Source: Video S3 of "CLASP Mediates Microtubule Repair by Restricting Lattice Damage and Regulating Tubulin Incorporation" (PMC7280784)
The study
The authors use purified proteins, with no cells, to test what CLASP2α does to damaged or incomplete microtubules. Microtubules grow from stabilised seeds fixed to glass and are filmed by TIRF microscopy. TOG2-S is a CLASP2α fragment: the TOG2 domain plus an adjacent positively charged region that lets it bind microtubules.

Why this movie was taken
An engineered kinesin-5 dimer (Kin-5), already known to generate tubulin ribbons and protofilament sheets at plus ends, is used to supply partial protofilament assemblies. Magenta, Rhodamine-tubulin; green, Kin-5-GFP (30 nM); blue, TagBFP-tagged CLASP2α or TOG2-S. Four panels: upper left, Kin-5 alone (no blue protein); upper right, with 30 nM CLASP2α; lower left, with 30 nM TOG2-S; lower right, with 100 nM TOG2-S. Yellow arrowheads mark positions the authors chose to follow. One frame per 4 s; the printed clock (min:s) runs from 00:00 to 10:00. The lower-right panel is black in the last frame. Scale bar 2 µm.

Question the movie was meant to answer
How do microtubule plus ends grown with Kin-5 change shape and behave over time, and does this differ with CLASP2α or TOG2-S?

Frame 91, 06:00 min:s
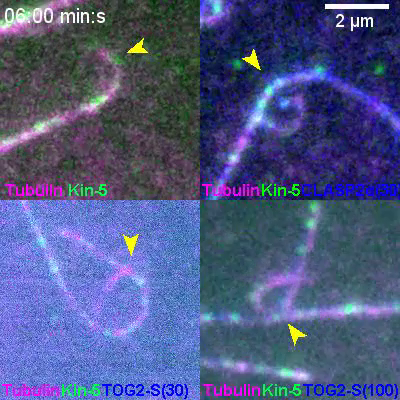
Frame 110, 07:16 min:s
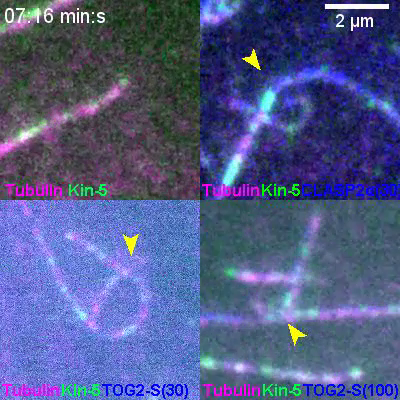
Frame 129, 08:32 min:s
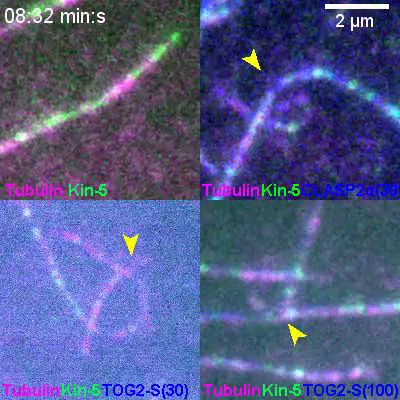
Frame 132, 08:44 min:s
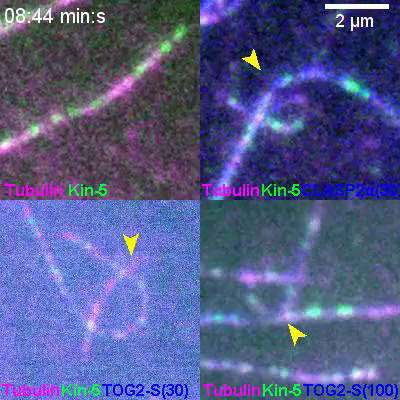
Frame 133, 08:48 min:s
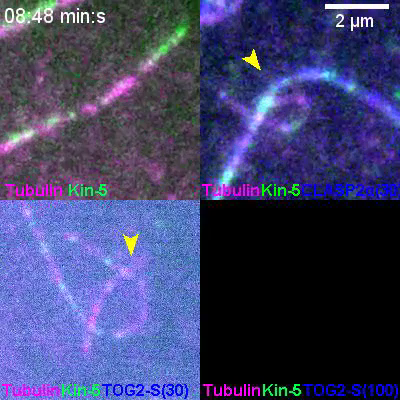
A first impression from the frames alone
A curled lattice springs into a straight rod within one step, and its freed end survives and later grows instead of shrinking. Seen: the ring's arc is curved at 06:16 and is a straight rod of similar length from 06:28. The rod keeps its length for about a minute, and from about 07:40 its Kin-5-bearing end extends with a thinner tubulin signal. Established: a freshly exposed GDP plus end normally shrinks fast, and the background notes cite rapid shrinkage of severed ends in tubulin alone. Inference: the arc was held bent by attachment at its tip and released elastic strain when that attachment broke, or it closed into a stiffer structure. TOG2-S may have protected the new end until it regained a growing tip. Kin-5 alone is already reported to let broken loops straighten, so survival and regrowth of the freed end is the newer part.

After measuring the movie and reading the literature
A curled microtubule springs straight, then regrows
In one microtubule in one field, a bent piece came loose, became straight within four seconds, stayed the same length for about 50 seconds and then grew again, which fits the break-and-regrow scheme the authors already draw and the loop breaking already reported with the kinesin alone.

This is one event in one microtubule, and the comparison that would assign a cause, matched curl breaks with Kin-5 alone, is not in the material.

In the 100 nM TOG2-S field, an end grown with Kin-5 curls into a ring that sprouts a rightward and an upright branch. What remains is a bent arc running from the upright branch to the base lattice. The arc is bent at 06:24 and a straight rod at 06:28. Signal leaves the arc's left wall and appears at the rod in the same interval, and two bright patches can be matched. The arc traces to 2.3 µm and the rod to about 2.1 µm, with similar tubulin content. A separate filament landing is very unlikely.

The rod's left end shows no net change for about 50 s. From about 07:16-07:24 a dimmer extension advances at about 1.1 µm/min to the panel edge. It has the brightness of other lattices in the panel; the rod is two to three times brighter.

The simplest account is elastic release of a bent lattice held at its far end. A curved stub stays behind and may overlap the old arc end. Either the lattice broke there or an existing tip came unstuck; 4 s sampling cannot tell. In the second case the end was never freshly cut and its survival is unsurprising. I had suggested that the arc doubled in tubulin before release. Normalised to the base lattice the rise is small (1.35 to 1.52), so I withdraw this.

Protection by TOG2-S is plausible but untested here. In the paper no severed plus end shrank to the seed with TOG2-S and 29% regrew at the cut, against 81% shrinking to the seed in tubulin alone (one example each in mmc4). Against a special role, the TOG2-S proxy is not raised on the rod, and in the Kin-5 alone panel an end that had shrunk back also stops, creeps about 0.5 µm in a minute and regrows (partly failed tracking).

The source paper draws breakage within a curl followed by growth at both ends and counts most new ends at 100 nM TOG2-S. Kin-5 alone was reported to form a loop that breaks and joins the growing microtubule. This field has no stills in Figure 2, and the abrupt release and pause are not described in the passages I found. It is a clear further case of a known kind. Its small remaining value is the timing: release within 4 s, then about 50 s without growth.

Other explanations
The first rival is a version of the main account; probabilities overlap.
1) An already free tip came unstuck, with no fresh break: about 40%. For: a bright end at lower left in frames 48-78; stub plus rod exceed the arc, with about 0.3 µm overlap. Against: in frames 84-97 the ring looks joined to the base; the overlap is near resolution. If true, the end was never freshly exposed and its survival needs no special protection.
2) The arc was two strands or overlapping sheets and one set sprang away: about 25%. For: arc and rod carry 2-3 times the tail's tubulin; a stub remains. Against: TIRF height could do the same.
3) Kin-5 alone gives the same survival and regrowth: about 45%. For: in the 1 Kin-5 alone panel, after shrinking, the tip moves from x=119 to 133 over frames 100-112 and 136 at frame 116 (about 0.5 µm in 64 s), then to 159 by frame 124 (lower threshold). So there is no shrinkage after 06:36. Against: that end shortened first and was not a freed arc; tracking failed in many frames and entirely with another method.
4) A separate filament landed: under 5%. Both changes share one interval, and length, patches and right-hand end match.
5) Focus or stage artefact: under 3%. Neighbouring filaments stay put.

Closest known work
PMC7280784 (source, opened): same assay and outcome, curls breaking into straight microtubules that grow; does not describe a sudden release or the freed end's timing. PMC4600729 (Chen and Hancock 2015, opened in passages; nearest prior paper): Kin-5 dimer alone; a curled plus end closes into a loop at 91 s, breaks at 98 s and is incorporated into the growing microtubule (Fig. 3g,h, Movie 3); bifurcated branches straighten and anneal. Same loop-break-straighten sequence without TOG2-S, seen by motor label with unlabelled tubulin. Left as new: one tubulin-labelled release with TOG2-S whose freed end pauses about 50 s before regrowing. PMC6035287 (Aher 2018, opened in passages): CLASP2α and TOG2-S stabilise incomplete ends, CLASP2α ends often curled; no Kin-5 ring or snap. PMC5515574 (abstract only): elastic strain in protofilaments curling from shrinking tips.

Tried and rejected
Two-fold thickening before release: first seen at one spot and as a raw rise in three of four ring sectors (low-left sector rho -0.05), rejected after normalising to the base lattice (1.35 to 1.52). Thin regrown tail: rejected, the rod is the bright outlier. TOG2-S enrichment at the freed end: none seen, weak measure. Kin-5 kymographs for polarity: 4 s sampling too coarse. Kin-5 alone tip tracking: ridge method failed, connected-region method worked in part. Equally sharp whole-arc release in the other three panels: 0 of 3; a partial change from round to pointed occurs in this ring at frames 46-47. Literature searches for another curl snapping straight returned only the Kin-5 paper.

